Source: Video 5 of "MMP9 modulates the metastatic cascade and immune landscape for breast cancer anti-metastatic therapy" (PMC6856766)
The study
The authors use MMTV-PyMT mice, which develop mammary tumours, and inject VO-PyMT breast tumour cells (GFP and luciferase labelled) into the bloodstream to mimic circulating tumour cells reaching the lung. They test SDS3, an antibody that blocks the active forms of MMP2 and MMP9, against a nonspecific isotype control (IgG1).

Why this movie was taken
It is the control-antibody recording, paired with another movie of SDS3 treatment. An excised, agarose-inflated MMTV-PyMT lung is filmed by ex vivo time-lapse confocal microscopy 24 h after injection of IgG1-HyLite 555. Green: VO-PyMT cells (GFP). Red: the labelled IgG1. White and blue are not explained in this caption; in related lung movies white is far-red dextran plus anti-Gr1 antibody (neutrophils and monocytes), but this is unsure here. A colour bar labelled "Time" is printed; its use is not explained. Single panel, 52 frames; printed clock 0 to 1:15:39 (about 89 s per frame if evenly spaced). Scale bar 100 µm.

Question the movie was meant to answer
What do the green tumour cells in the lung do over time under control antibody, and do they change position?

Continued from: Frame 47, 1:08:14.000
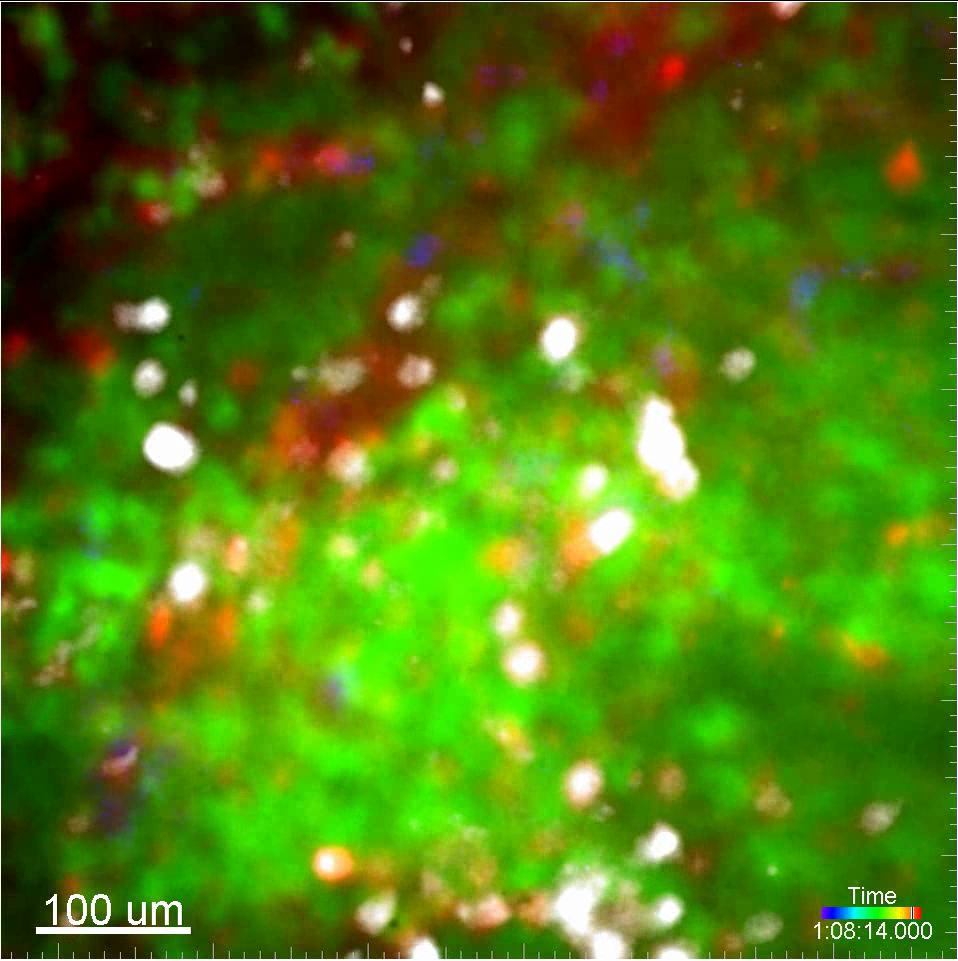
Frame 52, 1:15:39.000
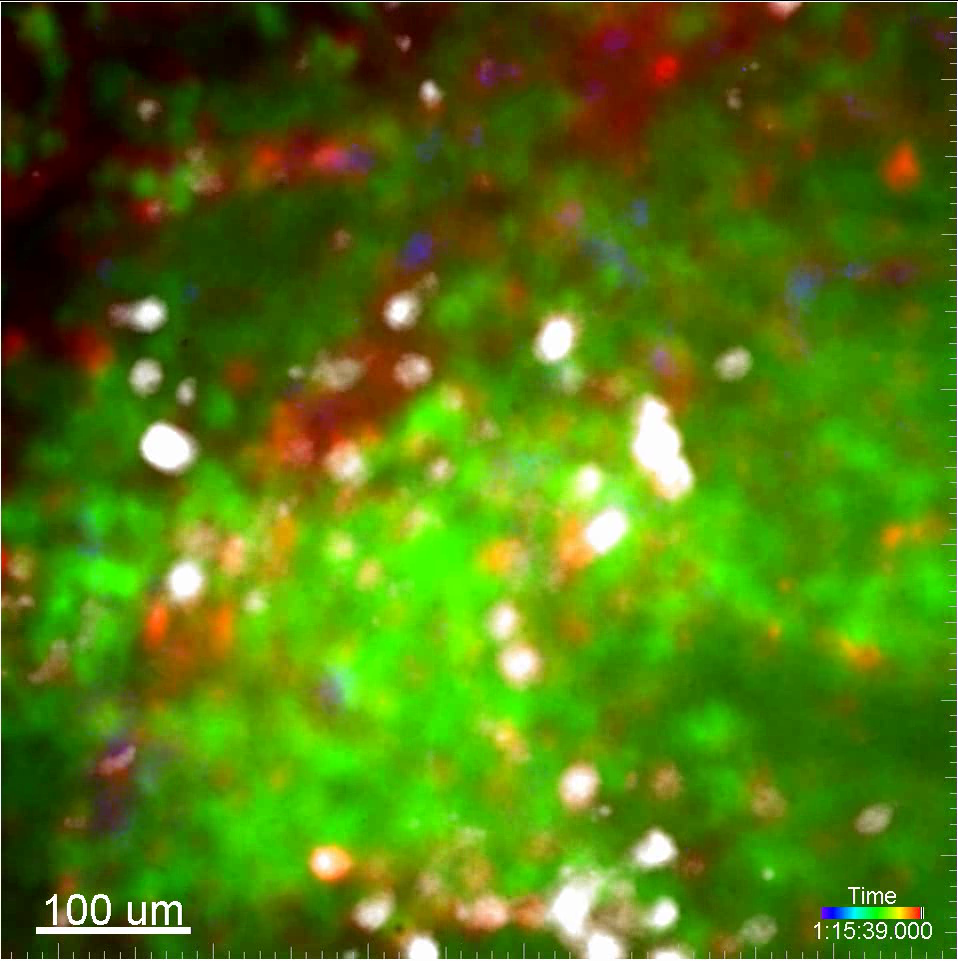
The tumour colony ends the recording where it began: over these last seven minutes GFP-positive cells keep their neighbours, and the IgG1-positive cells and most rounded bodies shift with them by roughly 2-4 µm. The shift is again uneven, with cells at the far margin also carried in a slightly different direction, which fits soft lung settling or deforming better than crawling. The lane outside the colony stays quiet.

A faint body in sparsely GFP-positive tissue becomes clearer, and an oval body near the far margin sharpens. Neither shows a path of arrival, so small depth changes explain them better than recruitment.

Over 75 minutes, then, control IgG1 gives a baseline with two behaviours: an anchored colony with persistent GFP, and a few GFP-positive and IgG1-positive bodies that travelled outward along one lane between about 0:29 and 0:52. Adhesion and crowding may hold the colony cells, but merged GFP could hide short-range motion. Because MMP activity is not reported here, neither behaviour shows or excludes matrix cutting; if the travelling bodies were carried by fluid, their movement says little about MMP-dependent migration.

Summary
Circulating breast tumour cells can lodge in lung capillaries, cross the vessel wall and grow. MMP2 and MMP9 cut matrix and may assist. Here, with control IgG1 intended to leave both enzymes active, GFP-positive tumour cells already form a merged colony at 0:00, with a few smaller GFP-positive bodies outside it.

Through 1:15:39 the colony stays anchored. Tumour cells, IgG1-positive cells and rounded bodies that may be myeloid drift together, unevenly, by about 15-40 µm in total, which fits soft, excised lung settling. GFP persists but dims by about a fifth on average, probably through bleaching or focal drift. One margin patch fades unevenly and more strongly.

The main movement is in a narrow lane beside rounded bodies just outside the dense colony. GFP signal arrives there by 0:11:52 and stretches along it by 0:25:13. A compact GFP-positive body then advances about 80 µm between 0:29:40 and 0:32:38, followed by an IgG1-positive body with a fainter GFP-positive one (0:38:34-0:44:30) and another GFP-positive one (0:45:59-0:51:55). All head away from the colony, and the lane is quiet afterwards. An IgG1-positive cell also elongates and leaves its rounded neighbour at the colony margin between 0:17:48 and 0:26:42.

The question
This movie answers the question partly. Under control antibody, most tumour cells stay where they are: comparing 0:00, 0:37:05 and 1:15:39, the colony and the separate GFP-positive bodies keep their neighbours once shared tissue drift is discounted. A few GFP-positive bodies do change position, in at least three passages along one lane at roughly 10-30 µm per minute. They may be single tumour cells or fragments in a vessel or airspace. With 89 seconds between images, successive objects could be mistaken for one, and fluid could carry them. In living mouse lung, injected or disseminated breast tumour cells were not seen to roll or migrate from where they lodged (PMC8811052), so passive transport in the excised lung deserves weight.

Merged GFP signal hides individual borders, so short-range movement, protrusions and movement in depth cannot be excluded inside the colony. The movie shows neither MMP activity nor when the colony cells arrested and crossed vessels; the stated 24 h refers to the antibody. In the paired SDS3 recording no comparable travelling GFP-positive body was found, but that is one field of another lung, so replicate lungs are needed before crediting SDS3.

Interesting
1. GFP-positive and IgG1-positive bodies use the same lane, in the same direction, within 25 minutes. Tumour cells and phagocytes may share a vessel, residual flow may carry both, or host cells may carry swallowed GFP. Confidence is high that bodies move relative to still neighbours and low for cell type and driving force. Faster z-stacks with a vessel label, nuclear tumour marker, myeloid markers and inert beads would separate these.

2. Control IgG1 collects in cell-sized spots, some lasting all 75 minutes. Phagocytes may take it up through Fc receptors, so the control antibody may not be biologically silent. Confidence is moderate for cell association and low for cell type. Macrophage markers, Fc-receptor block and labelled Fab fragments would test this.

3. An IgG1-positive cell or patch stays beside a rounded body inside the colony from 0:00 to 1:15:39. This could be a stable contact between host cells in a tumour niche, or two objects overlapping in depth. Confidence is high that they remain paired and low that they touch. Thin optical sections with myeloid and membrane markers would separate these.

